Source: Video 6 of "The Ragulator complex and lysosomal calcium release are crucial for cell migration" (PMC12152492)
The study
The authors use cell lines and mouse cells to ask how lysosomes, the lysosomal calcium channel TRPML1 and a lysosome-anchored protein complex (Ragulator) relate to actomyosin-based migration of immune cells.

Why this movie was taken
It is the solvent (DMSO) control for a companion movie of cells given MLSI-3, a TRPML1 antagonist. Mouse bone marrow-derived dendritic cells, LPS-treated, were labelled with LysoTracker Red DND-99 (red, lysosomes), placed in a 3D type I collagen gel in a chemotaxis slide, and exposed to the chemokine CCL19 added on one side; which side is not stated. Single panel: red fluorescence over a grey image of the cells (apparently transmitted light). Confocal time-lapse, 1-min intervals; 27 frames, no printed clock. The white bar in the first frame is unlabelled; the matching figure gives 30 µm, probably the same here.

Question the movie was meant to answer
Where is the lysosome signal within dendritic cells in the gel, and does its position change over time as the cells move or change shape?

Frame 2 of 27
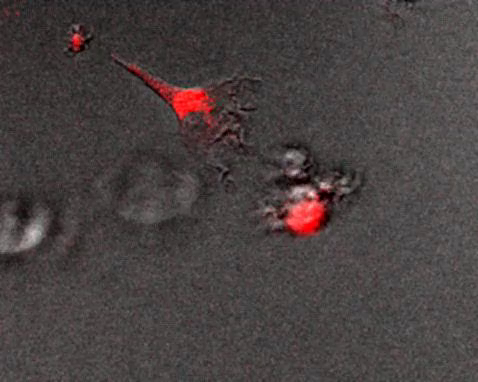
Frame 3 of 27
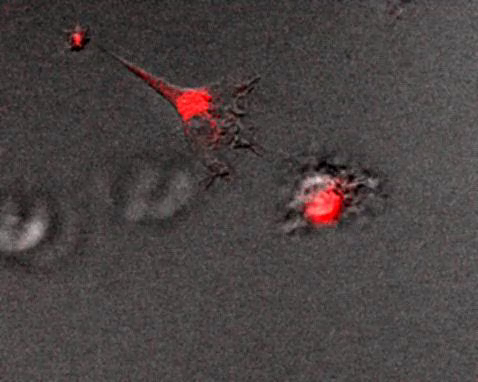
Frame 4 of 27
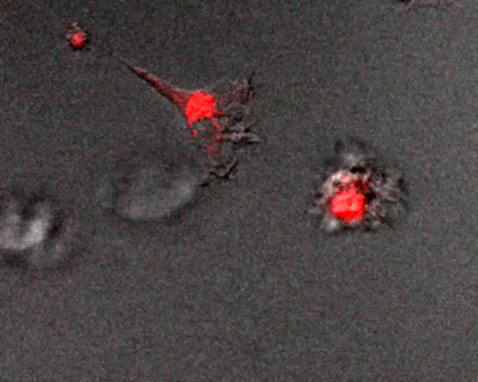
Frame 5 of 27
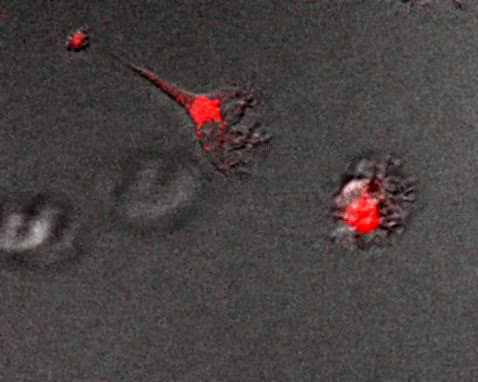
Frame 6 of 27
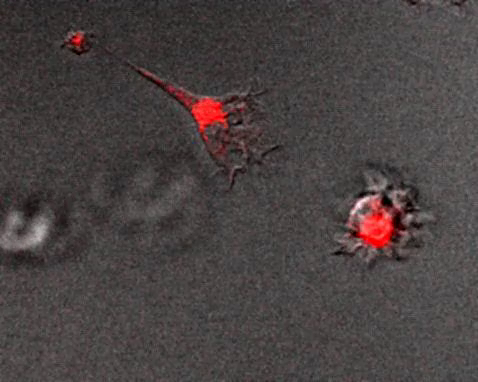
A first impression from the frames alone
The dome-to-lysosome axis keeps nearly the same orientation while the cell changes course, so the lysosome mass leads the probable nucleus on several fast steps. Seen: in frames 2-3 the cell moves with the dome on the advancing side and the lysosome mass behind. When the path turns in frames 4-7 the dome stays on roughly the same absolute side of the mass, so it now trails and the mass leads. It still trails to one side in frames 8-9, although the path turns again. Speed stays high throughout. Known: in many migrating dendritic cells the microtubule-organising centre lies behind the nucleus, although it can lie ahead. Inference: if the dome is the nucleus, turning here means choosing new protrusions without rotating the internal axis, and a rear lysosome position is not needed for fast movement. It also means both nucleus-lysosome orders occur in the solvent control, which weakens my earlier suggestion that the order seen in the MLSI-3 movie reflects TRPML1 block. Without a nuclear marker the dome could be cytoplasm or an out-of-focus edge.

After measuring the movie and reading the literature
Lysosomes sometimes lead in a turning immune cell
In one fast immune cell, the lysosome cluster stayed on roughly the same side of the cell through turns and so led on three of eight steps, but the bright bump taken for the nucleus is confounded by microscope shading and cannot be identified.

No nuclear marker or 3D stack exists here, so the nucleus-lysosome order claimed by the first reader is untested. What follows concerns one cell, nine frames and eight steps.

The compact dendritic cell is fast (4.7-8.7 um/min) and turns by up to 89 degrees, with no field drift to explain it. The bright dome beside its lysosome mass stays above or upper-left, drifting from 84 to 157 degrees. It leads clearly on one of eight steps, is roughly lateral on three and trails on four. The reader's frames 4-7 description holds; 'dome leading in frames 2-3' is mostly wrong.

The dome is a poor pointer. The grey image has shadow relief: debris (11 of 11 frames), blurred neighbours (11 of 11) and the tailed cell (9 of 11) are lit from about the same side. In a model disc, 1011 of 1296 geometries put the visible bright crescent in the observed range whichever side the lysosomes occupy; without shading, the readout recovers the true side. Two results oppose shading as the full answer. The compact cell's own texture statistic does not match (0 of 11), and a fixed geometry would not produce the 73-degree drift.

I therefore ran a test that does not use the sign of shading: where the lysosome mass lies within the whole cell outline. In 12 of 16 settings the mass stays on the lower side with little relation to turns (axis SD 11-23 degrees, heading 42). On three steps, 4-5 to 6-7, it is level with or ahead of the cell centre. The four strictest settings fail, and on the last two steps outline and dome disagree about which is ahead. So a steady off-centre lysosome mass is probable, not proven, and its cause is untested. The dome also carries more weak red than the rest of its ring in eight of nine frames, which does not favour a nucleus.

This does show, for one control cell and three steps, that a rear lysosome mass was not needed for speeds of 5.4-7.1 um/min. It says nothing about TRPML1. V5 has no comparable cell, so repeatability is untestable.

Fig S1C and its source data show this field but measure only tail and body distribution. The nearest paper, PMC12307229, shows with markers that untreated dendritic cells move in both organelle orders (20% MTOC-first in 1.7 mg/ml collagen, 60% in 3.5 mg/ml). What remains new is a single unmarked example of a steady side through turns. Low interest until repeated with a nuclear dye.

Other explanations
1. Shading alone explains the fixed side (about 30%). For: a check and a check counts above. Against: the outline test ignores the sign of shading and still gives a steady side (12 of 16 settings); the model gives a fixed apparent side for a fixed geometry, so the 73 deg drift needs some real change in shape or axis; strongly offset masses escape the observed range (5-8 of 12 positions inside at 13 px for most sizes); blurred cells have different polarity by another measure.
2. Dome is the nucleus, with its axis held through turns (about 12%, overlapping the best explanation). For: smooth round contour in frames 5-6. Against: no marker; dome redder than the rest of the ring in 8 of 9 frames, although out-of-focus red could fill a void; V5's tailed cell shows a darker oval.
3. Dome is cortex, ruffle or cytoplasm (compatible with 1 or the mixed case; not separable here).
4. Drift, tracking or overlay fault alone (under 5%): checks.

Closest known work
Nearest: PMC12307229 (opened, passages). Mature DCs in collagen with CCL19, MTOC and nucleus marked: 20% MTOC-first at 1.7 mg/ml (n = 125), 60% at 3.5 mg/ml (n = 97); lysosomes also lie ahead of the nucleus in confinement, and cells frequently revert in channels. Same: either order is possible in untreated DCs. Left as new: only that in one live cell the lysosome mass keeps about the same lab side through turns; no nucleus.
PMC7265309 (opened, passages): DC MTOC mainly behind the nucleus, moving in a remarkably straight line while lateral protrusions explore. Differs: marked MTOC, pillars.
PMC9179490 (opened, passages): Dictyostelium centrosome re-orients within seconds on turning; opposite behaviour, other organism.
PMC8184920 (opened, passages): DC lysosomes perinuclear if unpolarised, cell body and uropod if polarised.
PMC8487646 (opened, passages): main lysosome cluster plus small ones moving between cluster and front.
PMC10553818, PMC5614560: search results only. Renkawitz 2019: seen only as a citation.

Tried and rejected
- My first verdict, 'artefact', was withdrawn: the outline test went against shading as the whole explanation, and the first model (8 of 12 positions within 84-157 deg) used one geometry. The wider model gives 1011 of 1296 inside; 285 fall outside.
- I earlier said the dome range fits a static axis; a fixed geometry would give a fixed apparent side, so the drift is not explained by shading alone.
- Other measurements against shading: compact-cell odd statistic 0 of 11 in the 106-159 deg range; defocused neighbours bright at -90 to 0 deg (25 of 27 frames) and -142 to -120 deg (27 of 27) by dipole, possibly reversed by defocus; debris dipole measurable in only 11 of 27 frames (all 73-152 deg); tailed-cell dipole 78-132 deg except once 55 in frames 1-12, then scattered.
- The tailed cell's brightest spot is upward in most, not all, of frames 1-11, then scattered.
- The compact-cell dipole may be biased by darker grey under the red mass.
- Bright-ring centroid was scattered; whole-field shading angle was contaminated; phase reconstruction gave no nucleus.

